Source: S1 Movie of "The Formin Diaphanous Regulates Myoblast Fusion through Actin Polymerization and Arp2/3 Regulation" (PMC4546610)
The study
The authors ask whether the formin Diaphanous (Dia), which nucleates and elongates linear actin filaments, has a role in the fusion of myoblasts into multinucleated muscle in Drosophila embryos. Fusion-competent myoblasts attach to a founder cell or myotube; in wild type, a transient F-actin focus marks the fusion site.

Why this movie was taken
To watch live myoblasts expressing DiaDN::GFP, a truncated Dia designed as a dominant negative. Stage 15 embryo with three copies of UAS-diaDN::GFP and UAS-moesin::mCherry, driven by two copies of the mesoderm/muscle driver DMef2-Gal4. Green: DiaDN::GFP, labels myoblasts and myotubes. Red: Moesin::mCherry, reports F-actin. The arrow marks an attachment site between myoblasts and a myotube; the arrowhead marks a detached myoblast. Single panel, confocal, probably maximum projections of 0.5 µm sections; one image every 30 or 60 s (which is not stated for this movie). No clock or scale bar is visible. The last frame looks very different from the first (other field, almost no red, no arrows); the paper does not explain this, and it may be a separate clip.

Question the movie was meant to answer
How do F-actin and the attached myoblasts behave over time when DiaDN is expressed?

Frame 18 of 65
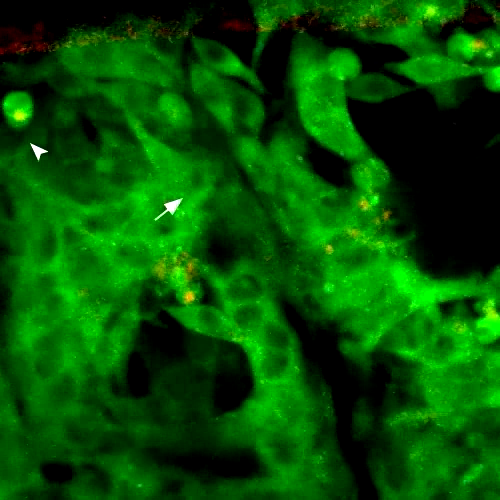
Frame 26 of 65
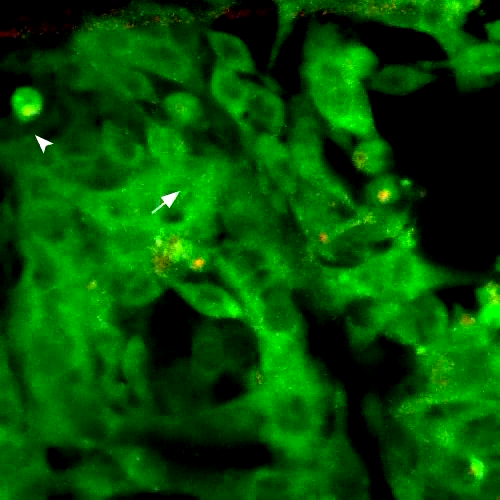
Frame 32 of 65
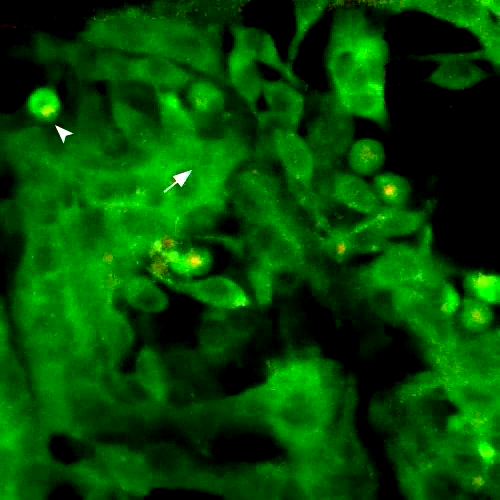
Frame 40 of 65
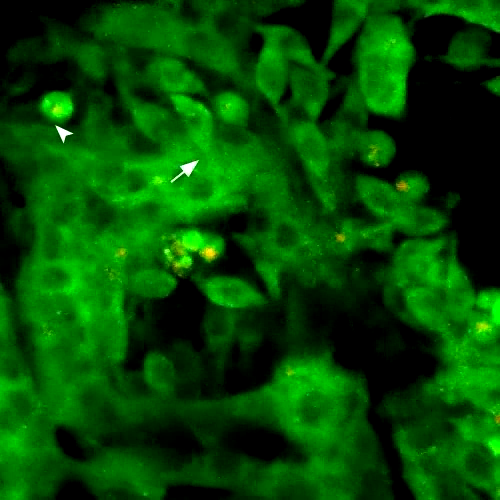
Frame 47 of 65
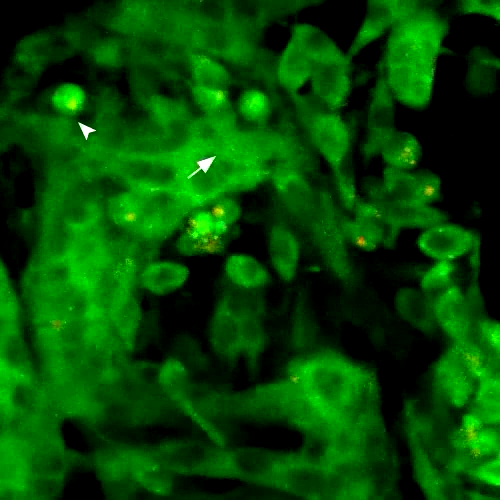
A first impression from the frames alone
The myotube limb appears to elongate, carrying the marked contact with it. The free end of the limb appears to advance by several cell diameters. Late in the movie it ends in fine straight protrusions (about frames 59-63). The marked contact moves the same way, while the debris cluster and the lower myotube block shift much less. Myotube extension may therefore continue although the attached myoblast does not fuse, which would separate DiaDN effects on fusion from effects on outgrowth. The notes treated this mass as nearly static. A deepening focal plane that uncovers more of an existing limb is the main alternative.

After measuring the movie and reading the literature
Myotube limb drifts with its neighbours, not outgrowth
In this one movie the muscle-cell limb that seems to grow across the picture is mostly carried along by a drifting, stretching field, and it gets a free end only because a strand of tissue beside it disappears, probably by breaking, between two frames.

The question was whether a myotube limb keeps growing while its attached myoblast, expressing dominant-negative Diaphanous, fails to fuse. Four tests that would settle it cannot be run here: 3D tracking, a membrane marker, a driver-only control and a second embryo. What follows concerns one limb in one movie.

The limb does advance across the picture. Its bright edge moves 95 px to the right in frames 18-57. But nearly everything else moves too, and unevenly: upper-right myoblasts by about 130 px, the left mass by 47, over frames 18-64. Tissue at the frame-18 edge, simply carried by this motion, would reach x=285; the measured edge is at 299. About 81 of the 95 px is therefore carriage. The limb stretches by x1.12, other tissue by x1.14-1.15. The gap to the one groove measured beyond the tip is 56 px at both frame 18 and frame 57.

Some numbers go the other way. The left-over excess is positive from all 15 related starting points, 4-19 px, and the middle-to-tip distance grows x1.22 over frames 18-64. The same flow falls 4-8 px short on two round control cells, so much of this may be tracking error. Slow growth of this small size is not excluded. 'Several cell diameters' is.

Two of the first reader's reference points misled. The lower block moves +71 px, like the limb; the debris lags the field and is a poor anchor.

The free end is also not an original tip. At frame 18 the limb adjoins a nucleated strand that runs to the lower block. The strand narrows from 46 to 23 px in frames 24-30, not quite steadily, and is gone at frame 31. Five nearby patches hold their brightness, which favours parting over a focus shift; the upper stump dims from 123 to 95, which does not. Tearing of one syncytium and separation of two cells look the same here, and any link to DiaDN is untested.

The fine processes are real, but they appear from frame 58, as the edge falls back from 299 to 271. Retraction fibres are my inference.

The paper uses the movie for the missing actin focus and failed fusion and reports muscle detachment and myospheres in fixed DiaDN embryos. That guidance and fusion are separable is already reviewed (PMC11417883). The two other movies cannot test this.

Conclusion: the image-space motion is real, the outgrowth reading is not supported, and one parting strand is the only point worth a second look.

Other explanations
1) Active outgrowth (about 10%). For: excess 4-19 px, always positive; middle-to-tip x1.22. Against: background stretches equally (x1.12 against x1.14-1.15), no gain on the neighbouring groove, edge recedes after frame 57.
2) A deepening section uncovers an existing limb (about 10% as main cause; may contribute, and could produce the small excess). For: the red rim leaves the field, dim deep cells come into view, sharpness falls slowly 2.27 to 2.09 over frames 30-45. Against: edge and groove move together, as drift alone predicts.
3) What opens the strand: mechanical parting (about 70%), for: narrowing over six frames, two stumps, lasting gap, five nearby patches steady. Strand leaving the z-range (about 20%), for: the upper stump dims 123 to 95 over frames 30-32, and narrowing was not monotonic (29, 31, 23 px). Other (about 10%). If it parted, a torn syncytium and two cells letting go cannot be told apart.
4) Late processes as exploratory filopodia (about 20%): against, they appear as the edge recedes, and the paper shows fewer filopodia with DiaDN in S2R+ and leading-edge cells (not measured there in myotubes).

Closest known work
PMC11417883 (opened, passages), review of myotube guidance, nearest to the first reader's claim: founder myotubes can be mononucleate during guidance, LO1 leading edges reach attachment sites before multinucleation, and guidance and fusion are called mechanistically distinct. Differs: not DiaDN. Left as new for the elongation claim: nothing supported.
PMC4546610 (source, opened), nearest to the strand opening: muscle detachment and myospheres with DiaDN, fixed. Left as new: one possible live parting of a multinucleate strand.
PMC6127725 (opened, passages): live LT myotube tips with filopodia, suppressed at attachment by integrin signalling. Differs: wild type and integrin/Git/Pak, not DiaDN.
PMC4256407, PMC8762229: titles and openings only, not opened. Searches on breakage or detachment returned no title or opening on live tearing of embryonic myotubes; that is a limited search.

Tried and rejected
Active limb extension as the main cause (edge against groove, flow-carried edge, residuals, pair stretch against background). 'Lower block static' (it moves +71 px). Debris as a fixed landmark (it is the outlier and lags the field, so it inflates extension). Last frame as a separate clip (unlikely). The drawn arrow as a tracker (hand-placed, stands still over frames 16-24). The automatic process tip (max x jumps between 352 and 389 because it picks up other borders; the roughly static tip is by eye). The 60% edge threshold is noisier than the 75% one (it jumps to 262-270 at frames 36-39), so 75% was used.

